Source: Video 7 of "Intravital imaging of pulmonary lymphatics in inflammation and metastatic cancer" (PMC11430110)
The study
The authors use a small 3D-printed suction window to hold still the tissue around pulmonary veins in living, anaesthetised, mechanically ventilated mice, and film the collecting lymphatics and the bronchovascular cuff spaces around these veins, in health, inflammation and cancer.

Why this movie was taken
It applies the method to lung metastasis. Rosa26-mTmG mice were injected intravenously with B16.F10 mouse melanoma cells expressing ZsGreen and imaged 18 days later. Green: ZsGreen, which marks melanoma cells and their fragments and stays fluorescent after being taken up by other cells. Red: membranes of host cells. Magenta: blood plasma (Evans blue is the plasma dye given in the methods). Imaging was with a 25x resonant-scanning multiphoton microscope. The file appears to join different fields of view: the scale bar is 50 µm in the first frame and 100 µm in the last. A clock is printed, but its units are not stated and it may restart between views; the frame interval is not given.

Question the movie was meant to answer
Where is melanoma-derived green material in and around the lung lymphatics, in what form, and does any of it move?

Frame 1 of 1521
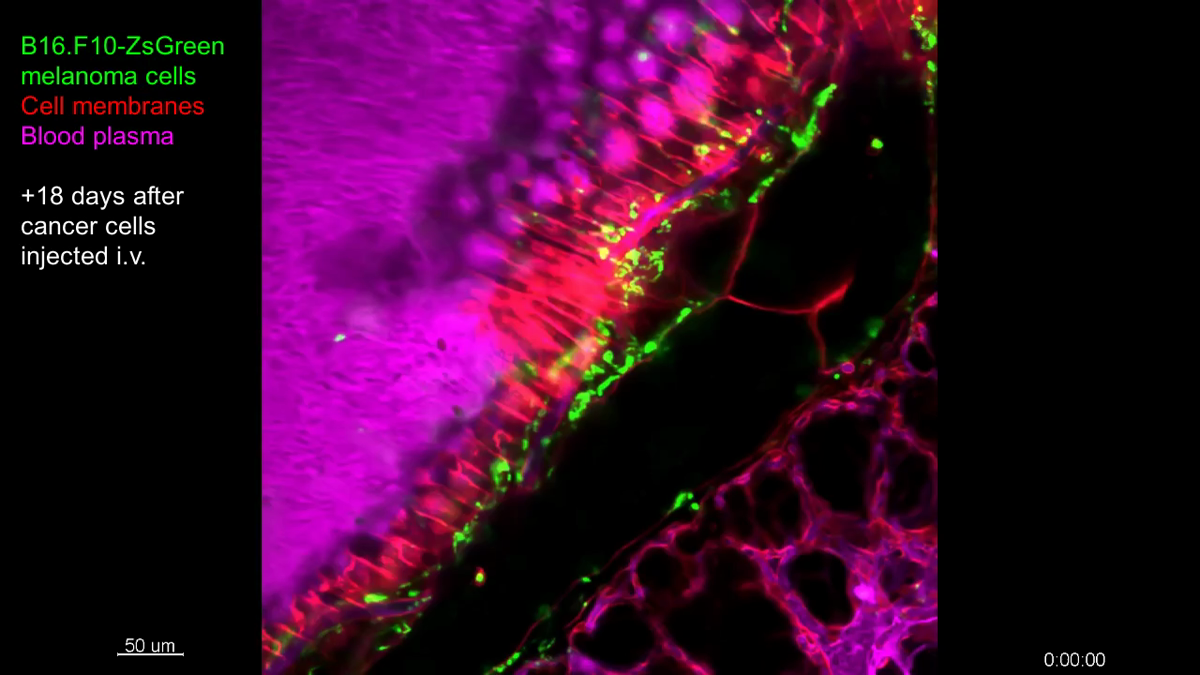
This is the drainage corridor beside a pulmonary vein in a living mouse lung. Plasma-filled blood streams through the large vein, whose wall carries regularly spaced, membrane-rich bands, probably the cardiac-type muscle that sleeves mouse pulmonary veins. On the other side, capillaries carrying plasma dye wrap air-filled alveoli. Between them lies a plasma-free space bounded by thin host membranes, either a collecting lymphatic or the bronchovascular cuff around it. The fine membranes that branch and meet across it resemble lymphatic valve leaflets, which favours a lymphatic, though one plane cannot settle this. Normally, interstitial fluid and immune cells enter lymphatics and valves keep lymph moving toward the lymph nodes. The experiment asks whether melanoma material uses this route.

Eighteen days after seeding, ZsGreen is already concentrated in the tissue along the venous side, with less on the alveolar side. Much of it forms granules and irregular clumps smaller than a typical whole melanoma cell, suggesting fragments, probably many of them inside phagocytes. ZsGreen alone cannot separate these from live tumour cells. A few bodies lie within the dark space, and one has a host-membrane rim around its ZsGreen core, as expected of a host cell that has engulfed tumour material. Whether any of them travel, a single frame cannot show.

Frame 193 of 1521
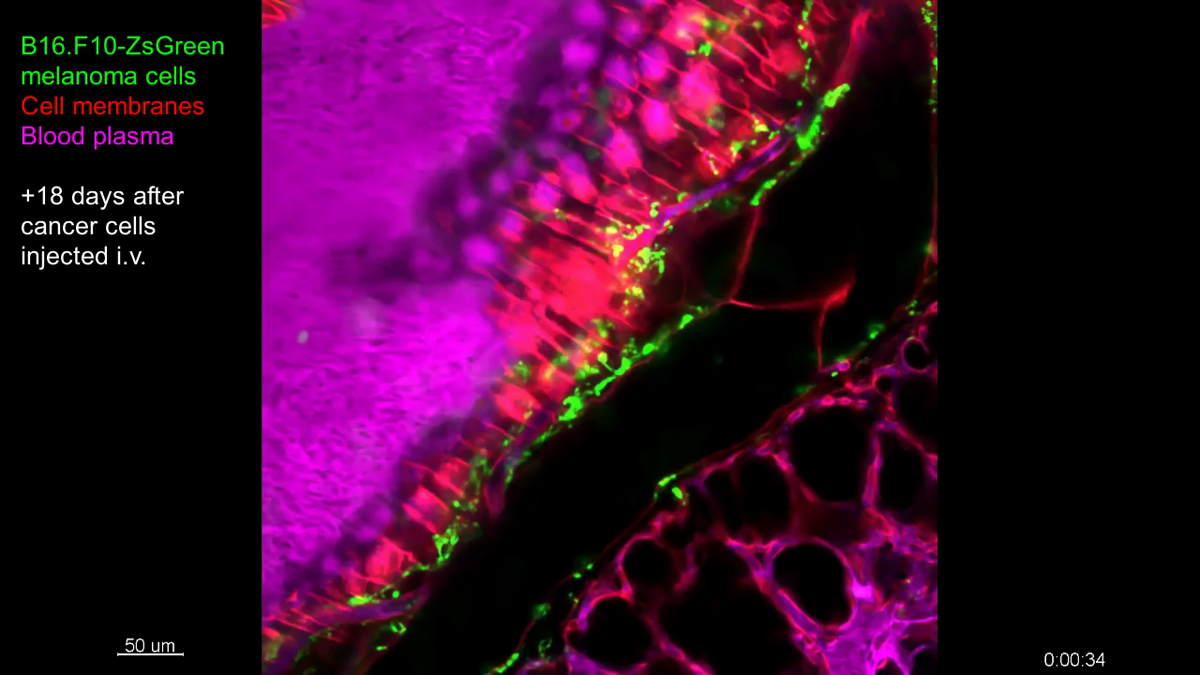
Lymph is carrying cells along the dark space in one direction here, while the melanoma deposit beside the vein stays put. The venous-side granules and clumps keep their arrangement, only shifting with the tissue, so they are probably held in matrix or in settled phagocytes. The free bodies travel. The ZsGreen body with the host-membrane rim moves about 135 µm toward the membrane leaflets in roughly 5 clock units, and a membrane-labelled cell without visible ZsGreen follows the same path. Later another ZsGreen body enters and covers about 340 µm that way in roughly 18 units; it is now a faint, out-of-focus spot nearing the leaflets. Beyond them, other bodies continue in the same direction.

If the clock counts seconds, they move at about 20 µm per second, far faster than leukocyte crawling (typically micrometres per minute), so fluid carries them. One-way traffic through paired leaflets whose joined tip points downstream makes this very probably a collecting lymphatic with a valve. The leaflets flex and return, but breathing or heartbeat could cause this as easily as valve action.

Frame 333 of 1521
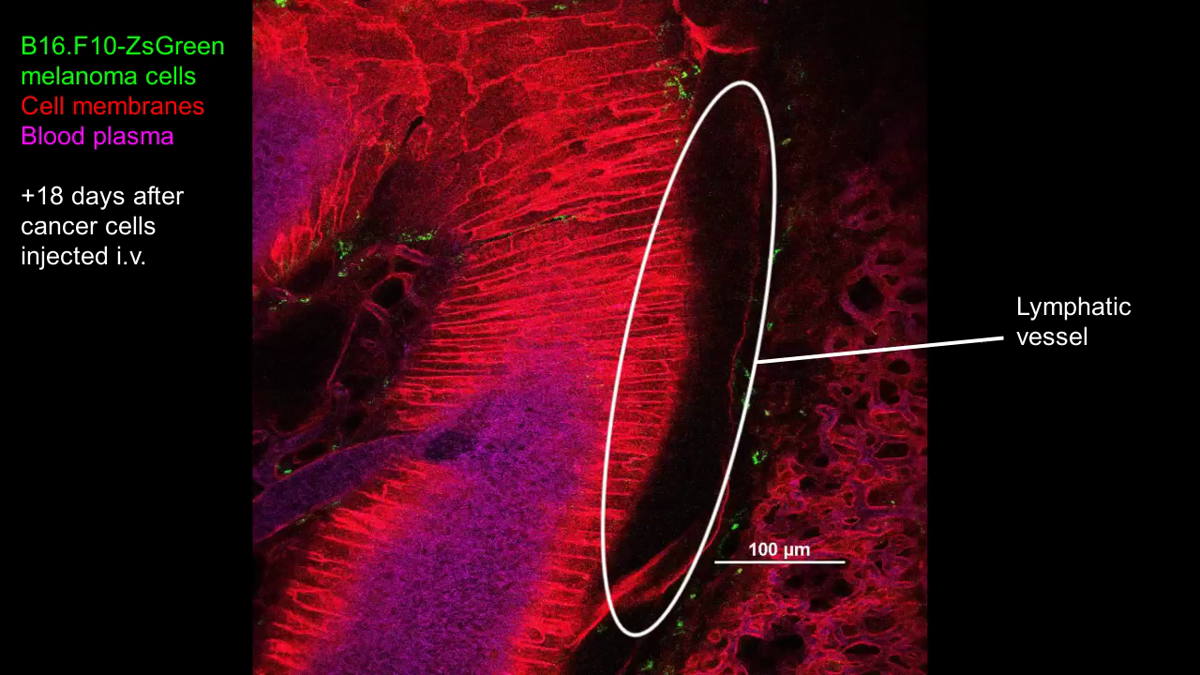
A lymphatic valve first holds up and then passes a melanoma-derived body, about 7–8 µm across, in the first corridor. The ZsGreen body drifting down the space reaches the leaflets and hovers there for about 10 clock units, rocking back and forth and going in and out of focus. In some views a gap shows between the leaflet edges; in others they meet. It then appears at their free tip and moves on about 120 µm in the next 6 units. A valve that opens intermittently would do this, although tissue motion also changes the layer seen. The venous-side clumps keep their arrangement throughout, and membrane-labelled cells without visible ZsGreen share the lumen.

The movie then moves to another, wider field, so the lower ZsGreen load is a difference between sites, not clearance. The authors label the dark channel along this vein a lymphatic; it excludes plasma dye and has a thin membrane wall. ZsGreen lies as small, scattered granules mostly outside that wall, toward the alveoli, and around a smaller vein joining the large one; none is obvious in the lumen. It is probably in perivascular connective tissue, perhaps inside macrophages. Elongated, membrane-outlined cells in the vein wall support the muscle-sleeve reading.

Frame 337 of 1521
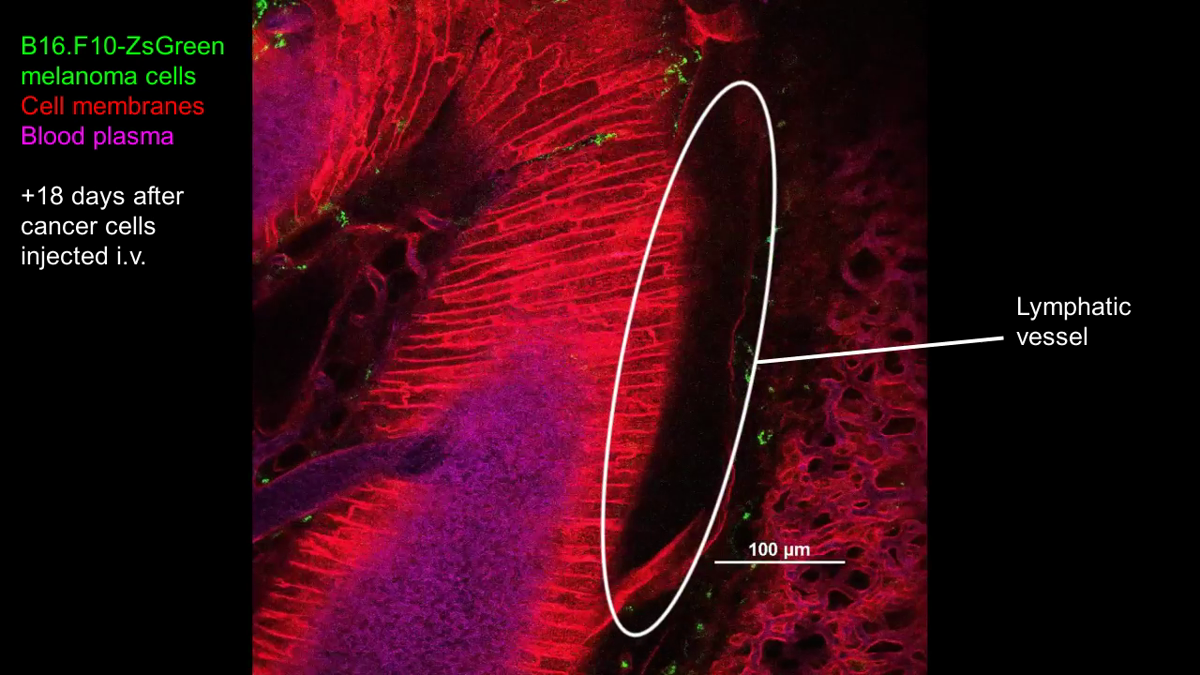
The optical section has moved to a slightly different depth here, through breathing, heartbeat or a focus step, so most of what changed is which layer we see. Muscle-sleeve cells, connective tissue and ZsGreen all change together: the broad cell outlines between the two plasma-filled venous lumens give way to narrower, aligned ones, and the dark connective-tissue wedge between the lumens extends further. One granule cluster in that wedge fades from view, while ZsGreen in a thin cleft running from it into the muscle sleeve becomes clearer. That is resampling, not clearance or migration.

The new layer does add anatomy. Melanoma material reaches into seams between the vein's muscle bundles, probably along connective tissue and perhaps inside resident macrophages, though ZsGreen alone cannot show the host cell. Granules still line the outer, alveolar side of the labelled lymphatic, and its lumen again holds no obvious ZsGreen, so nothing here shows lymphatic transport.

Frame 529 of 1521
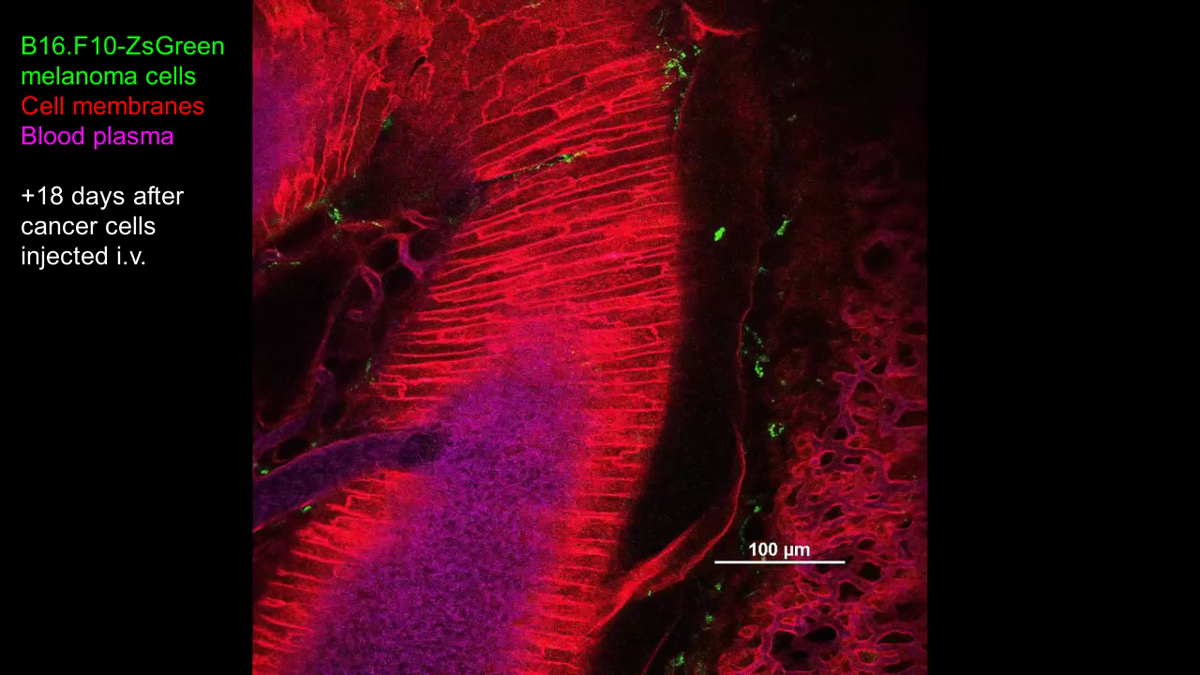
Lymph carries two kinds of melanoma-derived cargo along the labelled vessel, both away from the thick membrane fold. First comes a host cell about 15 µm across, outlined by a complete host-membrane ring around an off-centre ZsGreen core of about 5 µm. This is what a leukocyte that has engulfed tumour material should look like, perhaps a macrophage or dendritic cell. It travels about 320 µm and leaves the far end of the visible lumen. A brighter, solid ZsGreen body, 10–12 µm long and without a resolved host-membrane ring, then leaves the fold and covers about 260 µm so far. It could be a melanoma cell or a large fragment, though a heavily loaded leukocyte remains possible.

Both bodies rock back and forth as they advance, and so does the tissue: granules outside the wall swing by up to about 45 µm but return each time, while the cargo makes net progress. The rocking is therefore mostly breathing or heartbeat, and the advance is lymph flow. The two move at a similar pace, as passengers in one stream would. The fold may be a valve leaflet, but whether the flow leads toward a node is not shown. The outer granules remain resident, probably held in tissue or macrophages.

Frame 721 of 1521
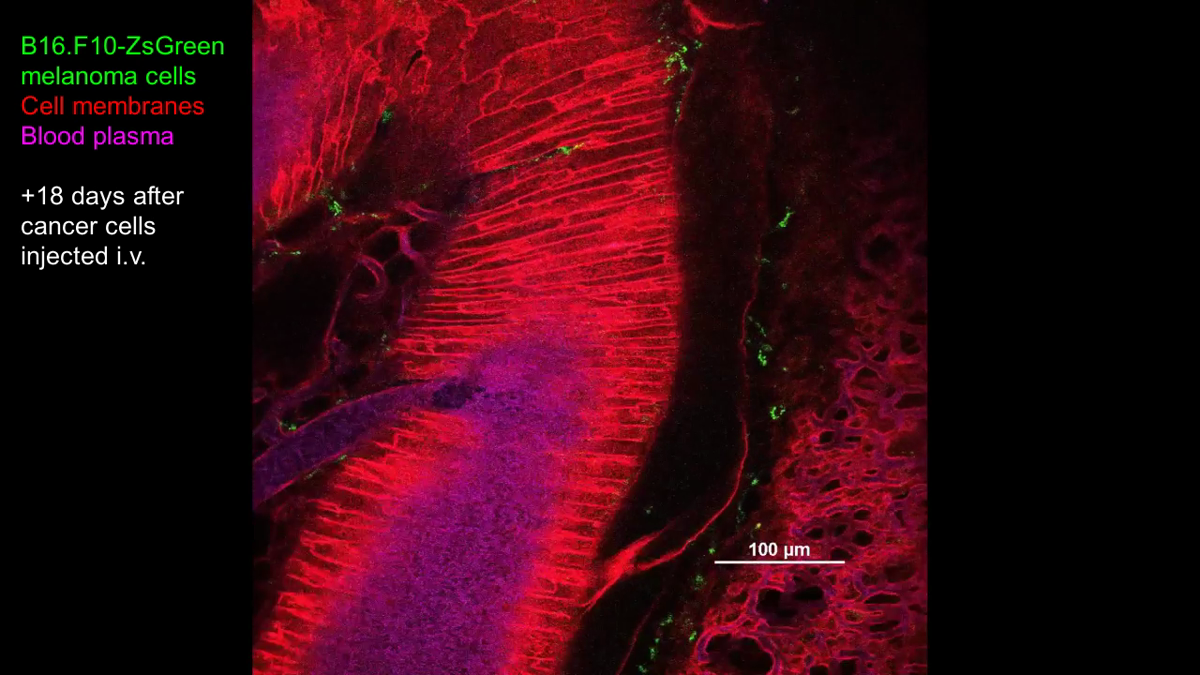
Transport in the labelled lymphatic is intermittent: the bright ZsGreen body travels roughly another 100 µm down the vessel and leaves view early in this interval, and then the lumen stays free of comparable cargo. Only near the end does a faint speck appear near the membrane fold, too dim to call a cell. Sparse cargo in moving lymph would look like this, although material outside the optical plane would be missed. An empty lumen therefore does not mean that lymph has stopped.

The granules outside the wall swing with the tissue and return, with no net displacement, supporting a resident pool. ZsGreen in the muscle-sleeve cleft drops from view, then returns in the same seam as the vein and its tributary shift and largely come back. This reversible displacement, probably from breathing or heartbeat, changes the layer sampled and argues against clearance or migration.

The fold's base looks divided now, as it has at moments before. Two leaflets of a valve cut at a suitable level would look so, but the neighbouring muscle changes with it, so this does not show a valve opening.

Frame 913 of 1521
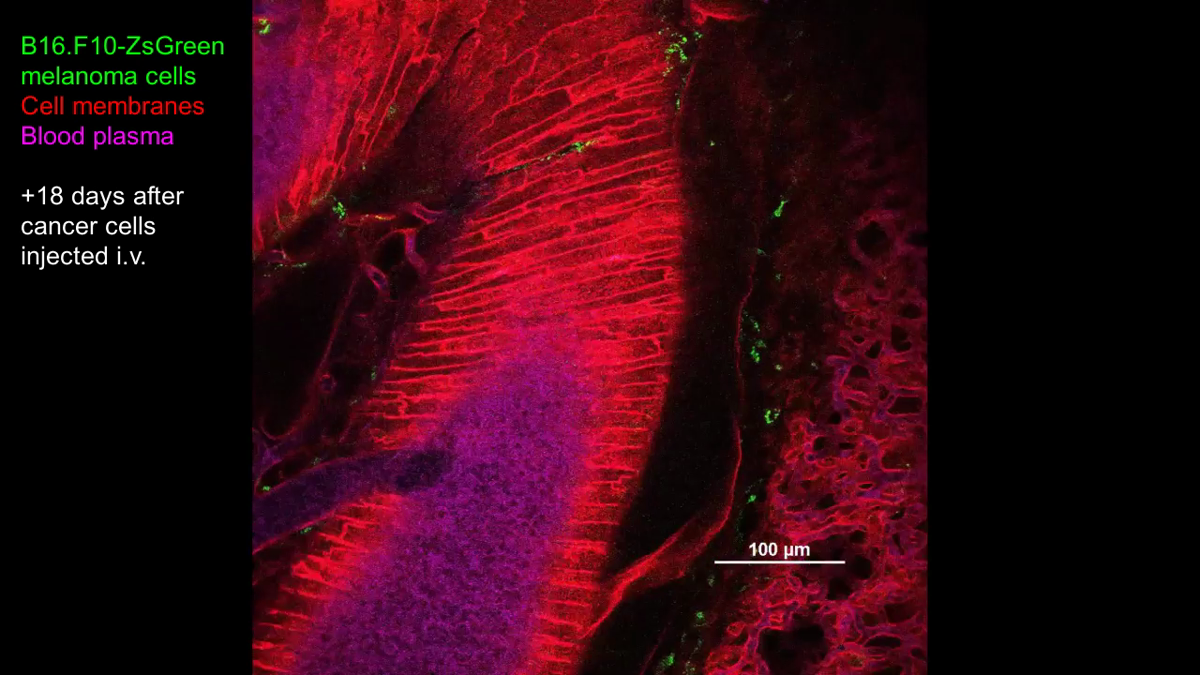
Lymph in the labelled vessel carries one small, dim cargo particle the full visible length, slowly at first and then several times faster. A group of tiny specks, at most about 8 µm across, rocks near the membrane fold with the tissue and makes little headway. It then picks up speed along the lumen, and ends near its far end about 300 µm from where it started. The direction is the same as before, away from the fold. Lymph moves slowest close to walls and in the pockets beside a valve, so the particle probably lingered there before entering the faster central stream; a change in flow is the alternative.

The specks also show weakly in the membrane and plasma channels, so they may be debris in a phagocyte or even autofluorescent material, rather than pure ZsGreen fragments. No host-membrane ring is resolved.

The outer granules and the tributary mouth swing back and forth and return, again a resident pool moved by breathing or heartbeat. The fold's base appears as one band again, so its division was probably a matter of layer rather than a valve opening.

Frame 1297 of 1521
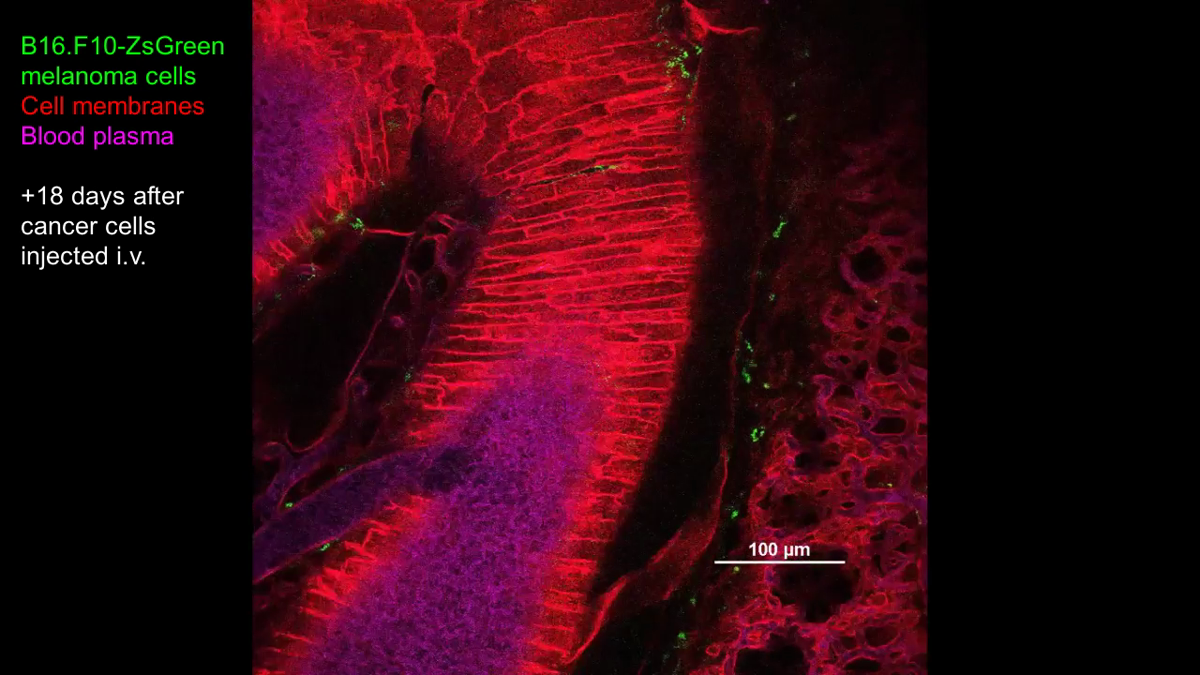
Lymph in the labelled vessel brings a cluster of cells after a long quiet stretch. The small speck leaves early and the lumen then carries no obvious ZsGreen, until two bright bodies, about 9 and 6 µm across, come away from the membrane fold together. They are tracked for about 350 µm in the earlier direction, the pair starting about 15 µm apart and spreading to nearly 50 µm. The larger leaves at the far end. A small body lies level with it and then ahead; this may be the original partner in a faster part of the stream or another body.

Membrane-labelled host cells without obvious ZsGreen travel before and alongside the pair, and another host cell with a tiny ZsGreen core follows. Cargo therefore arrives mixed with leukocytes, as a pulse. The larger bright body has no clear host-membrane ring and could be a small melanoma cell or a large fragment; the smaller has a faint halo in some views, which fits a loaded host cell.

Granules outside the wall and in the muscle-sleeve cleft remain through these passages, so nothing visible links the resident pool to the moving cargo. The tissue keeps swinging and returning, so apparent widening of the space between the veins need not mean fluid is filling it.

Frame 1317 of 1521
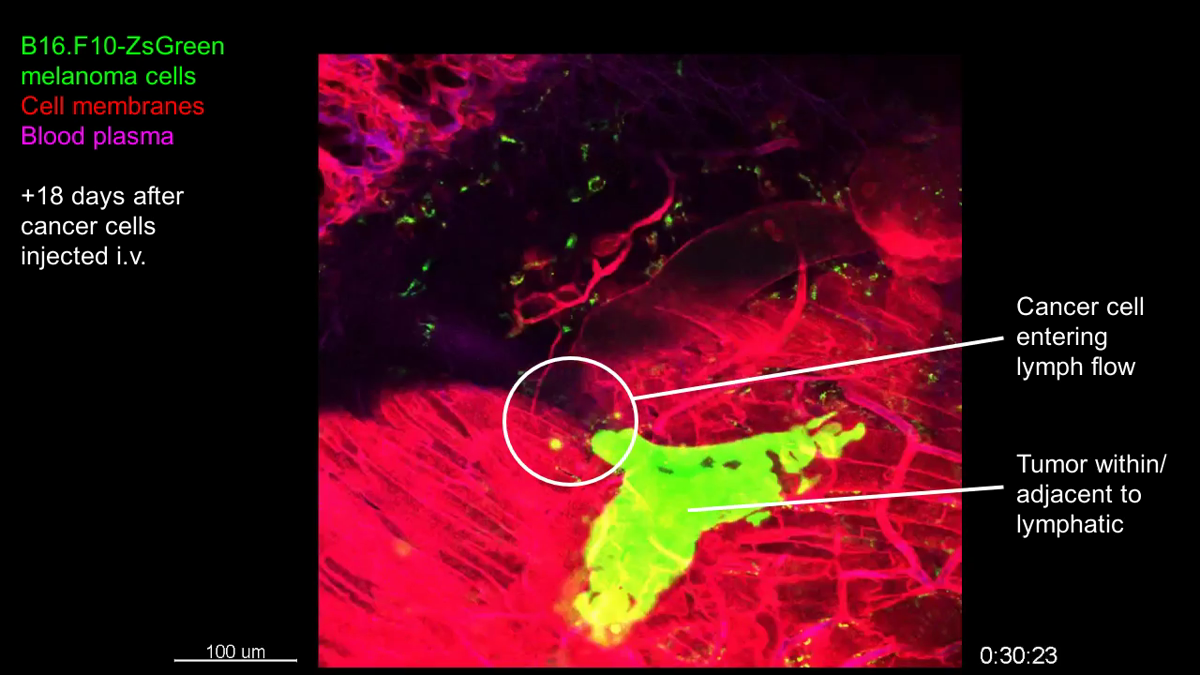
Before the cut, the labelled lymphatic carried no obvious ZsGreen and its outer granules stayed in place. The movie then moves to another site, so the large ZsGreen mass is not sudden growth.

Here melanoma has formed a colony, a plausible source for the cargo seen elsewhere. The cells make a nearly continuous, lobed mass about 240 µm across on muscle-like host tissue, probably a vein sleeve. Host-membrane strands cross it, perhaps stroma or small vessels. The elongated lobes may follow a lymphatic lumen or the tissue beside it; the authors' label leaves both open.

Just beyond one blunt lobe lies a compact ZsGreen body about 10 µm across, with a smaller one nearby. The authors call this a cancer cell entering lymph flow, but one view shows neither detachment nor movement, and a loaded leukocyte remains possible. In the neighbouring connective tissue, scattered granules and a few ring-like ZsGreen outlines fit material held inside phagocytes, probably macrophages.

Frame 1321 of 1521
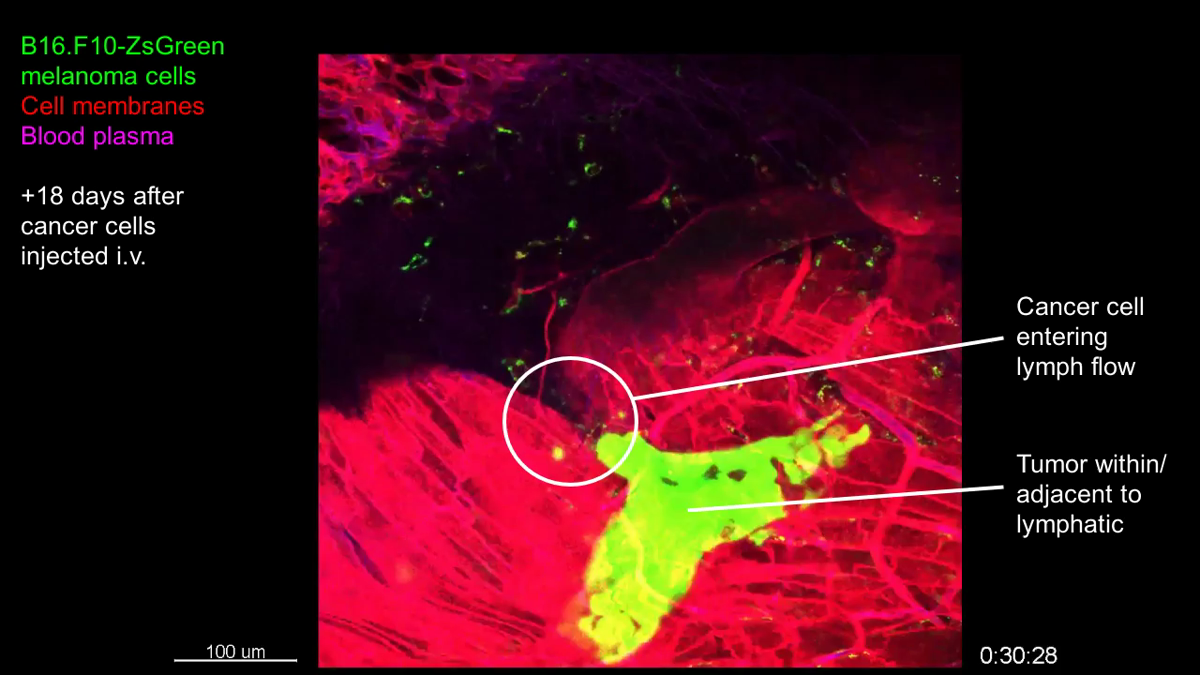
The melanoma colony stays anchored in the vein-side tissue here, and the body marked as a cell entering lymph flow stays beside it. That body shifts only about 7 µm, in roughly the same direction as the neighbouring lobe, and stays about 25 µm from the lobe's edge. It is therefore moving with the tissue. It could be held against a wall, lodged in the tissue or sitting in nearly still lymph; nothing detaches in this interval.

The surrounding anatomy changes much more. Branching small vessels in the connective tissue largely drop from view, while a plasma-containing vessel beside the colony becomes a continuous arc over the muscle. Breathing or heartbeat has probably changed the layer sampled, so this is not vessel growth or loss. The colony keeps its outline, internal gaps and crossing membrane strand, so it probably deforms with its host tissue. Its nearby blood vessels could supply it, but whether it lies inside the lymphatic remains unresolved.

